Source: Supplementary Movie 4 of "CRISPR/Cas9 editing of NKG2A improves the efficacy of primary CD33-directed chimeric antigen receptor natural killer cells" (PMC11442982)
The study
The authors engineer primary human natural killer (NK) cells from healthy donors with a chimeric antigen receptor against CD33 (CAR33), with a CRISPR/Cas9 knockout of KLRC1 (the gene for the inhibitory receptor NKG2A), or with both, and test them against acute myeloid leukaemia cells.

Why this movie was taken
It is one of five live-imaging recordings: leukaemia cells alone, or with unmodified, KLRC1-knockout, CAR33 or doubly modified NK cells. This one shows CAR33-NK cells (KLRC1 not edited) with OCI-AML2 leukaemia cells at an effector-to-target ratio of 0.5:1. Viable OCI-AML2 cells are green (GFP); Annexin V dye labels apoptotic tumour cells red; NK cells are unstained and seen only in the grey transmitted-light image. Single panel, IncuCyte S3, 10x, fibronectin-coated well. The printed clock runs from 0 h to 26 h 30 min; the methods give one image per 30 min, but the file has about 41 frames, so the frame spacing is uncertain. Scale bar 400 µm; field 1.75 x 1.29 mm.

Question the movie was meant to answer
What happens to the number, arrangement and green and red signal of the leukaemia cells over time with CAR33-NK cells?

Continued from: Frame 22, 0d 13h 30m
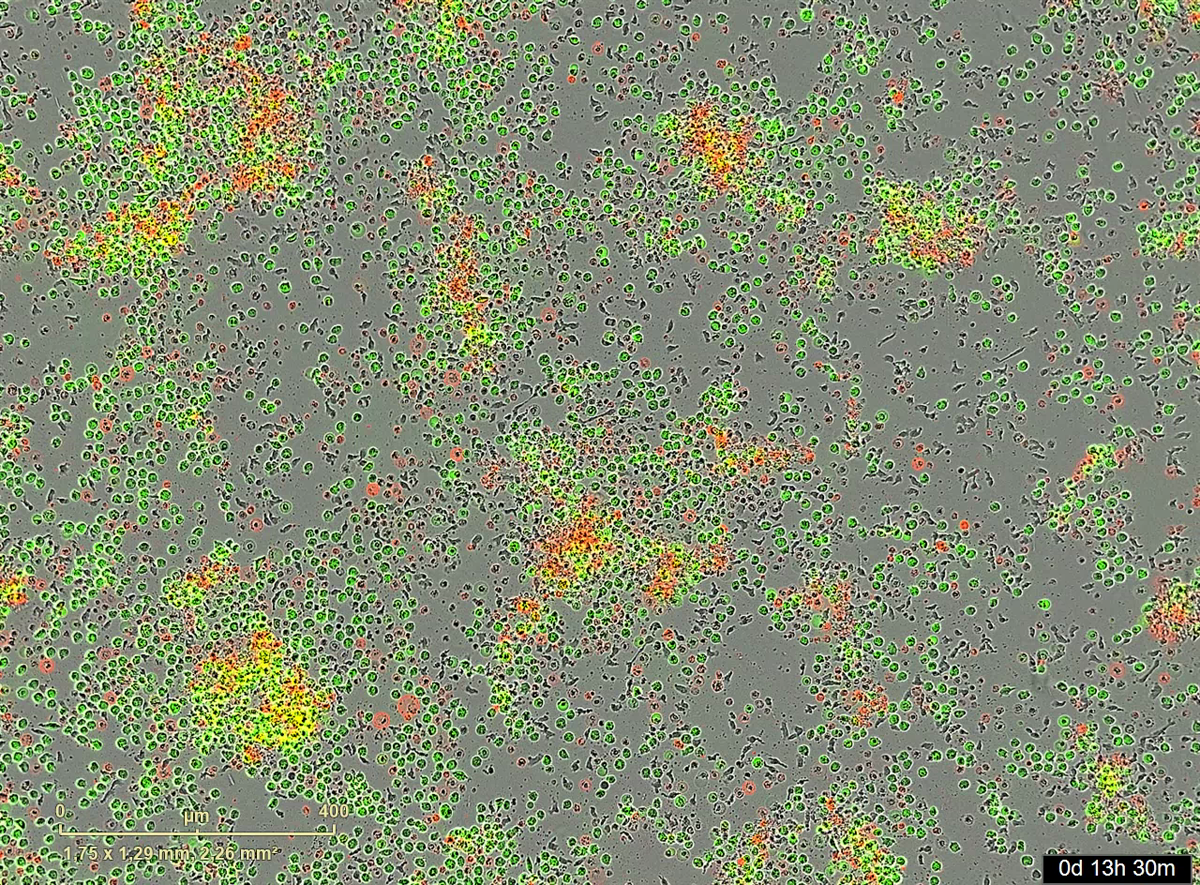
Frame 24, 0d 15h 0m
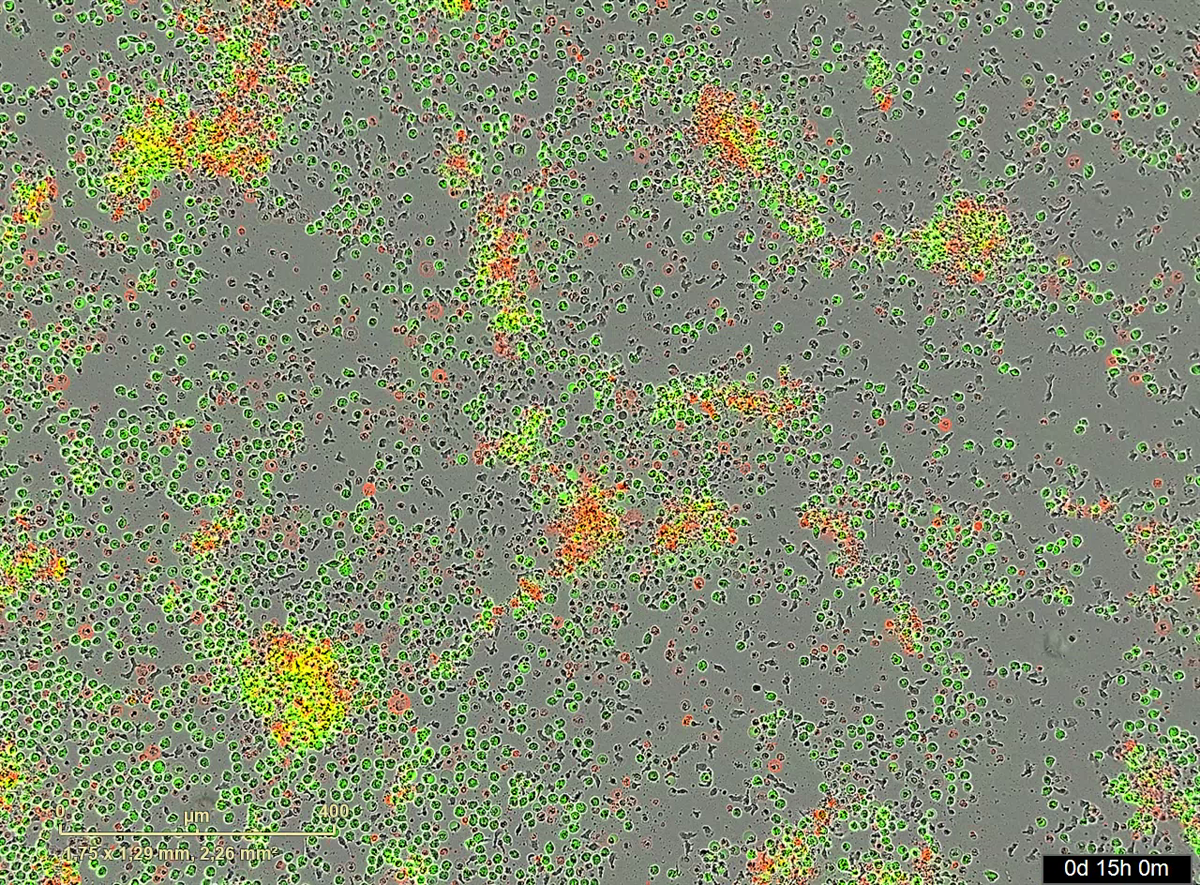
The shared aggregates are condensing into discrete bodies, some now dominated by dying cells and others still rich in living leukaemia. The arm that split from the corner aggregate by 13.5 h is still linked by a narrow bridge at 14 h and lies against the main body again by 15 h, so that separation was temporary. The mass merged at 12 h tightens further, from roughly 200 to 155 µm across, and the loose cells around the central core gather into separate clumps and a strand. NK cells pulling on shared contacts, plus leukaemia adhesion, remain the likely cause.

The central core stays Annexin V-rich and GFP-poor across these frames, which favours real local death over a passing change in stacking. The merged mass instead keeps strong GFP, perhaps because it holds fewer effective NK cells or because NKG2A restrains them. GFP-positive cells look sparser below the corner aggregate, but gathering could explain that, and living sheets persist elsewhere.

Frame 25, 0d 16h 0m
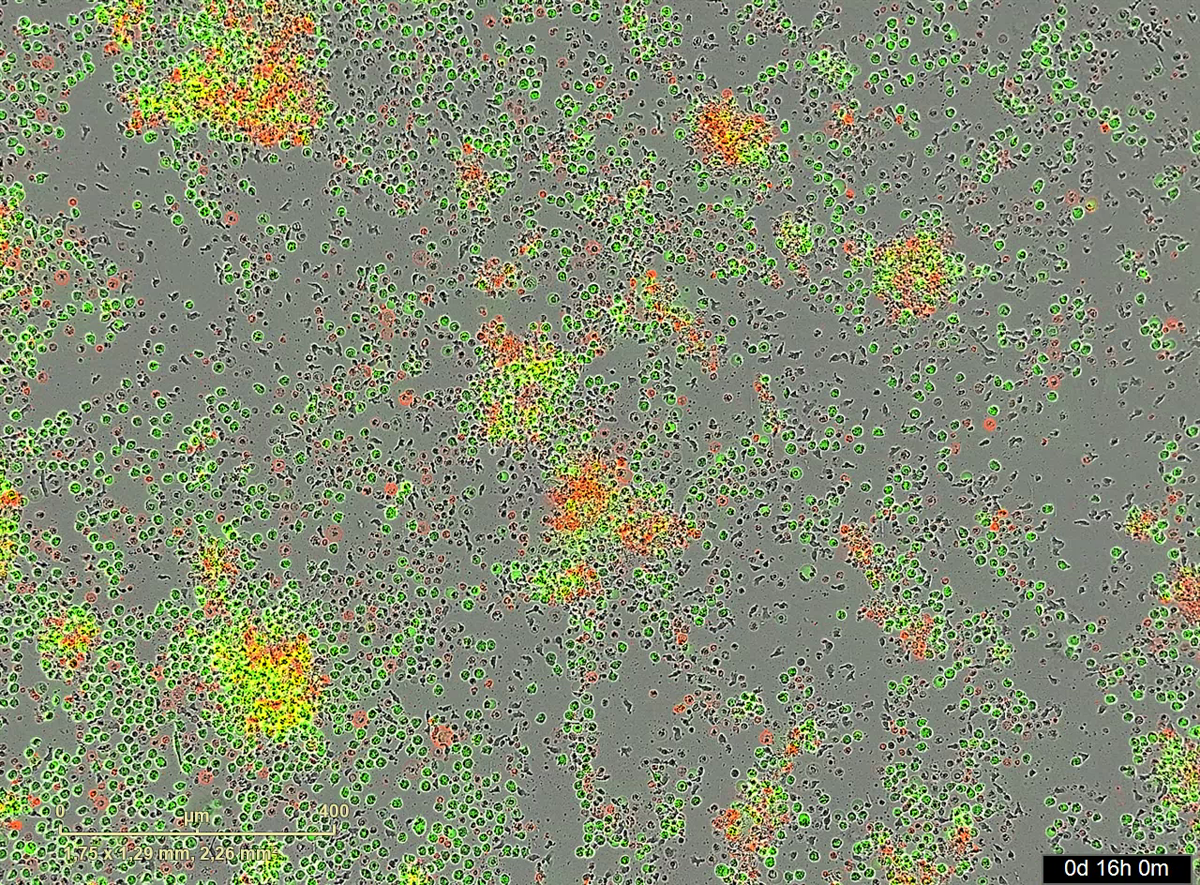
CAR33-NK cells and leukaemia are still drawing into fewer, denser shared bodies while the living leukaemia outside them thins slowly. Over this hour the corner aggregate's two lobes and much of the looser band above them pack into one broad, dense mass. The elongated mixed column above the central core also shortens from roughly 230 to 180 µm, apparently taking in the GFP-rich clump below it. The core and its mixed neighbour move from about 160 to 100 µm apart and now touch. Isolated corpses do not follow these converging paths, so local pulling by NK cells and adhesion between cells probably explain more than drift does.

The core stays Annexin V-rich, whereas the mass merged at 12 h still keeps strong GFP, so killing remains uneven between bodies. Outside them, free GFP-positive cells have fallen from about 1,400 at 12 h to 1,090, without the bodies covering more ground, so recruitment alone is an unlikely cause. Some round, leukaemia-sized cells show little GFP, with or without Annexin V, and may be leaking or dying; however, GFP-positive cells persist nearby, often beside presumed NK cells.

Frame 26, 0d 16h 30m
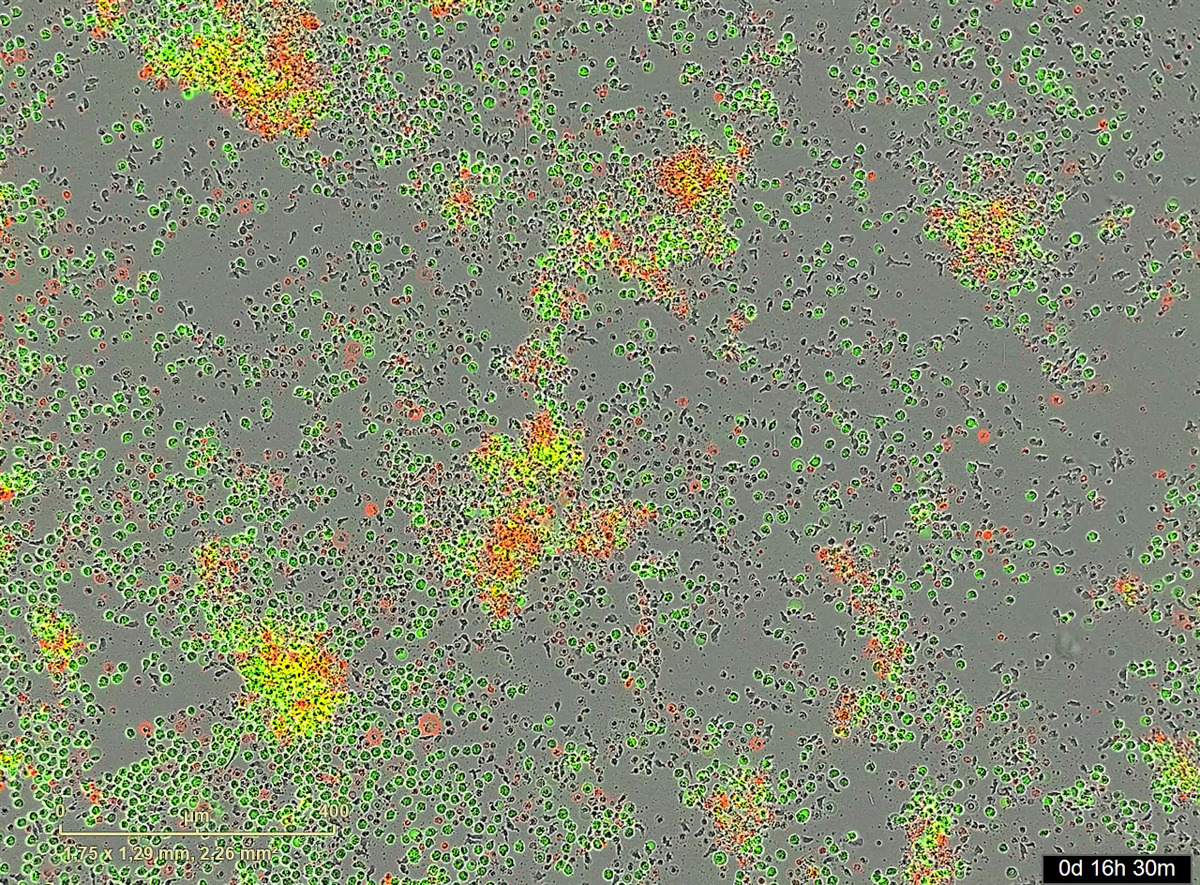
The shared bodies are joining into a longer network, probably because motile CAR33-NK cells pull on leukaemia held at several contacts. The mixed column and the central core close from roughly 180 to 125 µm apart and now touch, with the small cluster below the core apparently drawn in too. Above them, the upper mixed cluster and the diagonal strand approach from about 280 to 160 µm, joined by a loose bed of mostly GFP-positive cells. A string of cells now links this group toward the column.

The mixed cluster on the far side instead moves away, so bodies travel about 100 µm in differing directions while an isolated corpse shifts little. That is roughly 3 µm per minute, close to the 2.3 µm per minute used for human NK cells among tumour targets (PMC2980494), and activated NK cells have been seen dragging targets along (PMC3945532). For whole bodies this is fast, so local flow remains possible.

The core stays Annexin V-rich and the mass merged at 12 h GFP-rich. Living leukaemia remains in the spaces between, often beside presumed NK cells, but it has thinned by several per cent in this half hour, so regrouping and slow loss proceed together.

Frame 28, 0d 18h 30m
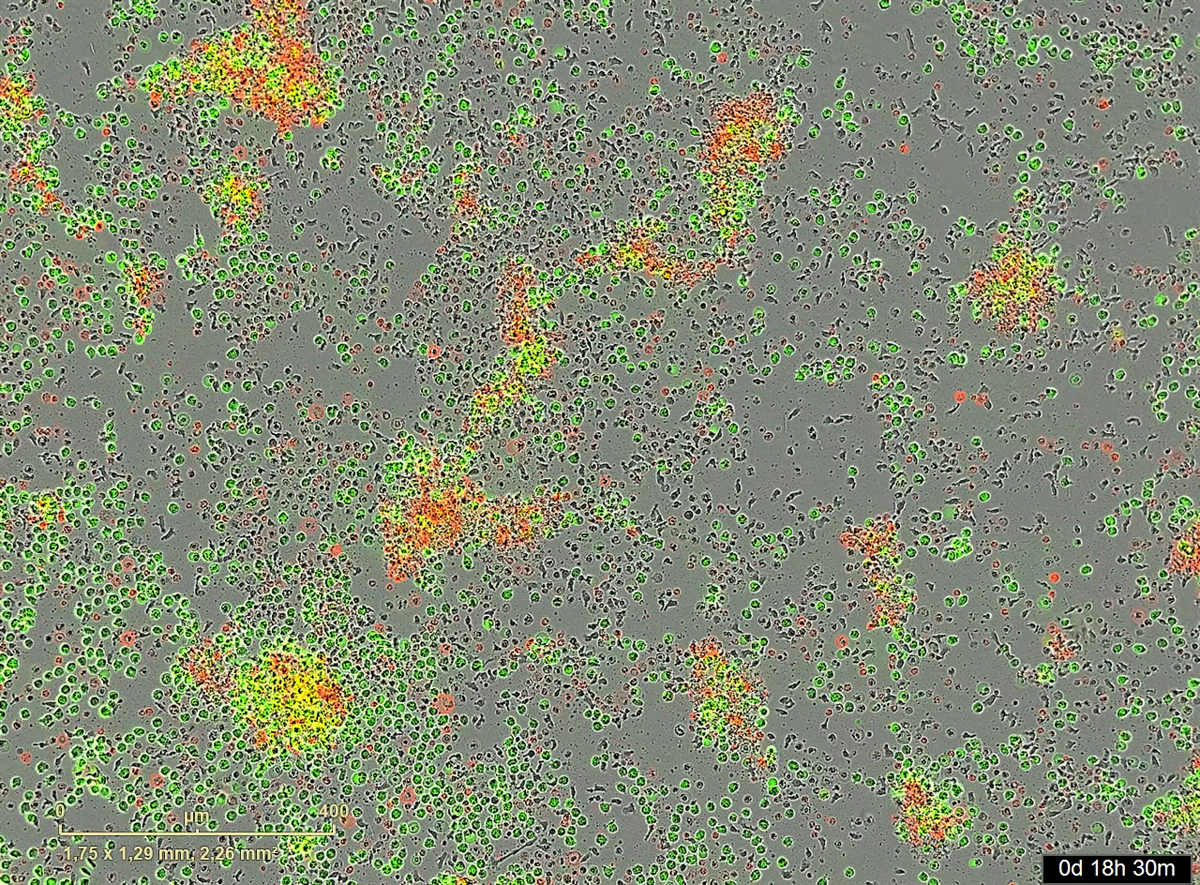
The shared network is being pulled into longer chains rather than collapsing into one mass. By 17.5 h the GFP-rich column has apparently left the Annexin V-rich core, their separation rising from roughly 115 to 300 µm, but a string of cells still links them at 18.5 h. The upper cluster and diagonal strand likewise part, then are bridged again. A nearby isolated corpse moves little, so crawling NK cells pulling on weak contacts remain likely, though local flow could contribute. The joining reported at 16.5 h was therefore temporary contact.

Death is becoming more prominent in some bodies: the corner aggregate now looks richer in Annexin V and poorer in GFP, resembling the core, although new arrivals or restacking could contribute. The mass merged at 12 h still keeps strong GFP as an Annexin V-rich clump reaches its edge.

Between chains, GFP-positive cells are sparser among presumed NK cells and GFP-poor round cells: only about 960 remain free, half the number at 7 h. Since 12 h the bodies have not spread to take them in, so killing probably accounts for part of the loss, although stacking hides some cells and living sheets persist.

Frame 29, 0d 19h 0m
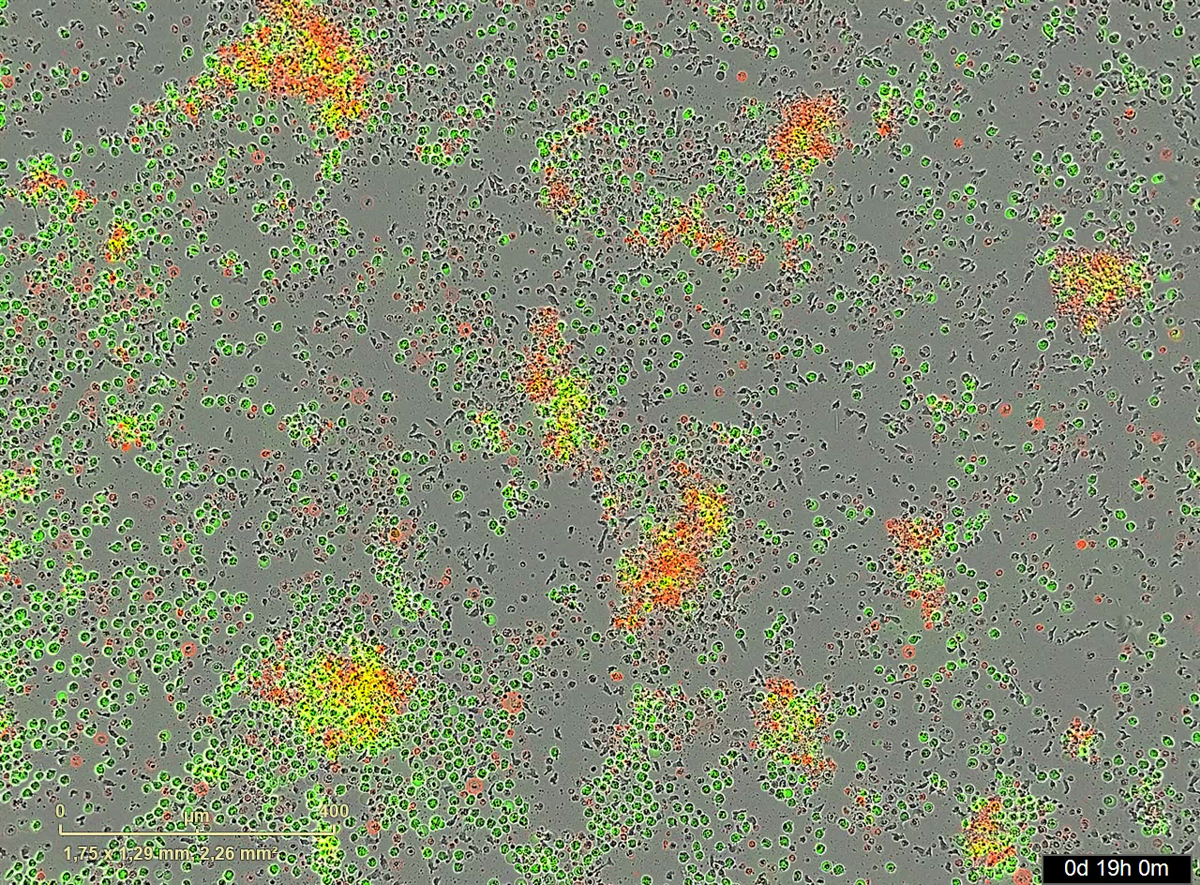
The Annexin V-rich core is travelling as one cohesive body, so its adhesions outlast its ties to neighbours and substrate. Isolated corpses beside the GFP-rich mass share a shift of about 100 µm, probably stage or well movement. Relative to them, the core moves roughly 250 µm, from one side of the mixed column to the other, and leaves mostly bare substrate behind. Its side arm folds against it, and the string linking it to the column gives way, partly gathering into the column and a small clump; only loose cells now bridge the two.

About 8 µm per minute is several times the 2.3 µm per minute used for single human NK cells among tumour targets (PMC2980494), and very fast for a body of this size, so local flow or sliding probably carried it, weakening the earlier preference for crawling alone.

The core keeps its strong Annexin V, while the folded arm overlaps GFP and Annexin V, perhaps only through stacking. The mass merged at 12 h barely moves beyond the common shift and stays GFP-rich within its living sheet, so this interval shows transport rather than clear new killing.

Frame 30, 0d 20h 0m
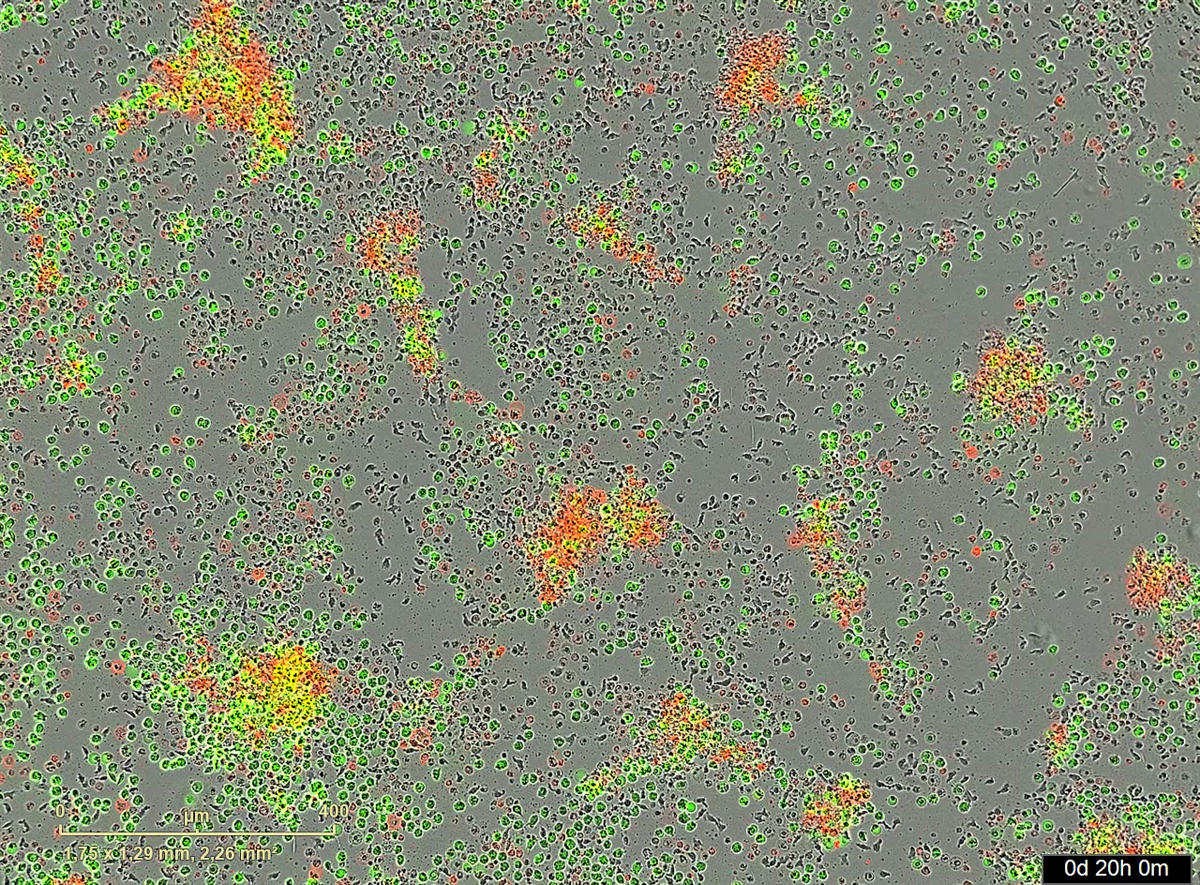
The bodies are again reshaping and changing partners. Beyond a common shift of about 100 µm, shared with the GFP-rich mass and probably stage or well movement, the mixed column travels a further 180 µm or so yet keeps its Annexin V-rich and GFP-rich ends. Its separation from the core widens from roughly 300 to 440 µm, leaving only scattered cells between, so contacts within the column outlast those between bodies. Local flow remains as plausible as NK pulling.

The core's folded arm swings outward but stays joined, and now shows more Annexin V relative to GFP, perhaps from further local death. Nearby, one rounded cluster draws out into a strand, while another spreads into two arms as the adjacent GFP-positive sheet thins, probably partly recruited into them.

Many round, GFP-poor cells lie outside the bodies near presumed NK cells. They may be leukaemia losing GFP, but rounded, unstained NK cells could look alike. The GFP-rich mass and its sheet persist, so clearance remains incomplete.

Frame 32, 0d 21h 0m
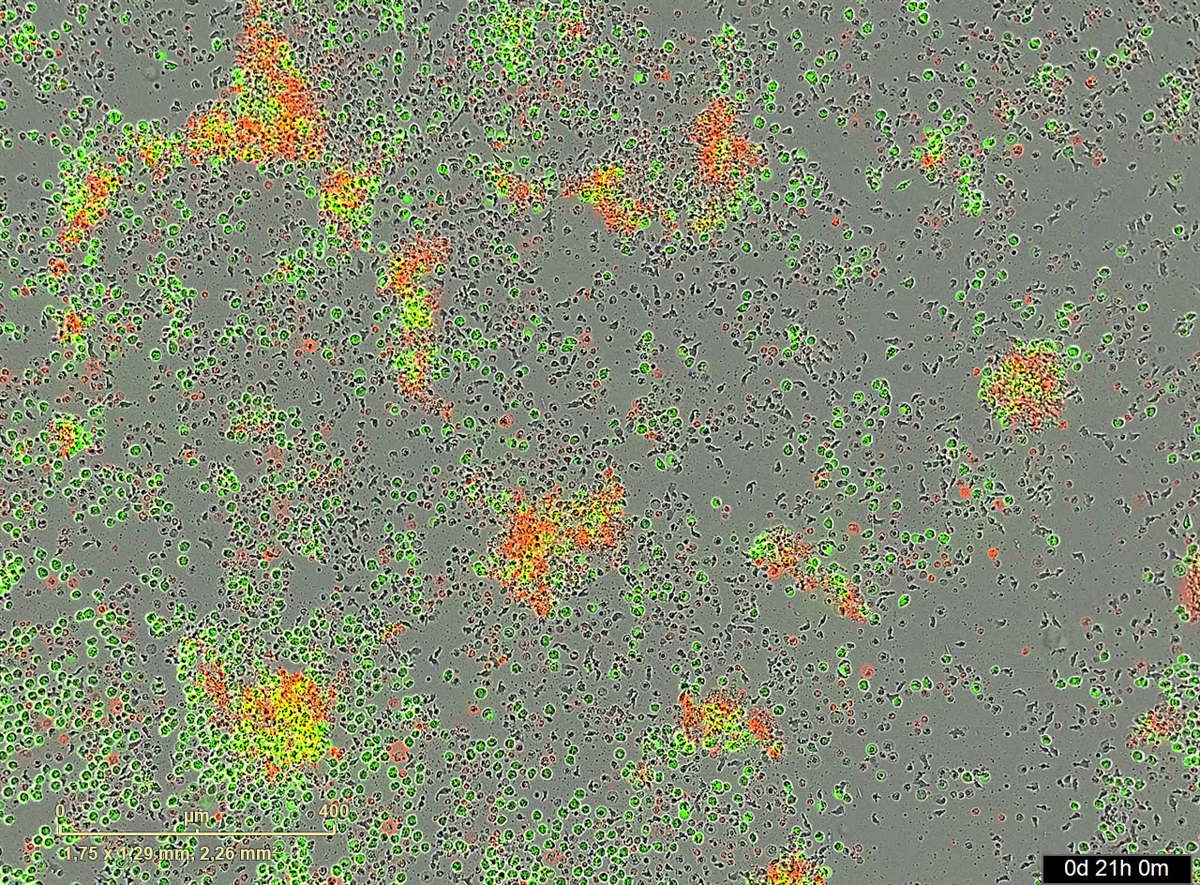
The shared bodies are still exchanging bonds, with contacts made and broken within half an hour. By 20.5 h the corner aggregate extends an arm that joins the mixed column in one continuous chain. By 21 h that chain has broken, stranding a mixed clump between them, while the aggregate is strung toward the clusters on its other side. Elsewhere the upper mixed cluster and diagonal strand close from roughly 310 to 180 µm, now loosely linked. The two-armed cluster contracts from about 260 to 150 µm and loses its GFP-rich arm. These differing paths fit NK cells pulling on weak contacts, though flow could contribute.

The core and its arm look looser, with GFP still mixed into Annexin V, which weakens the 20 h suggestion of further death in that arm. Many GFP-poor cells and presumed NK cells lie between bodies, yet the GFP-rich mass and its living sheet persist, so clearance remains patchy.

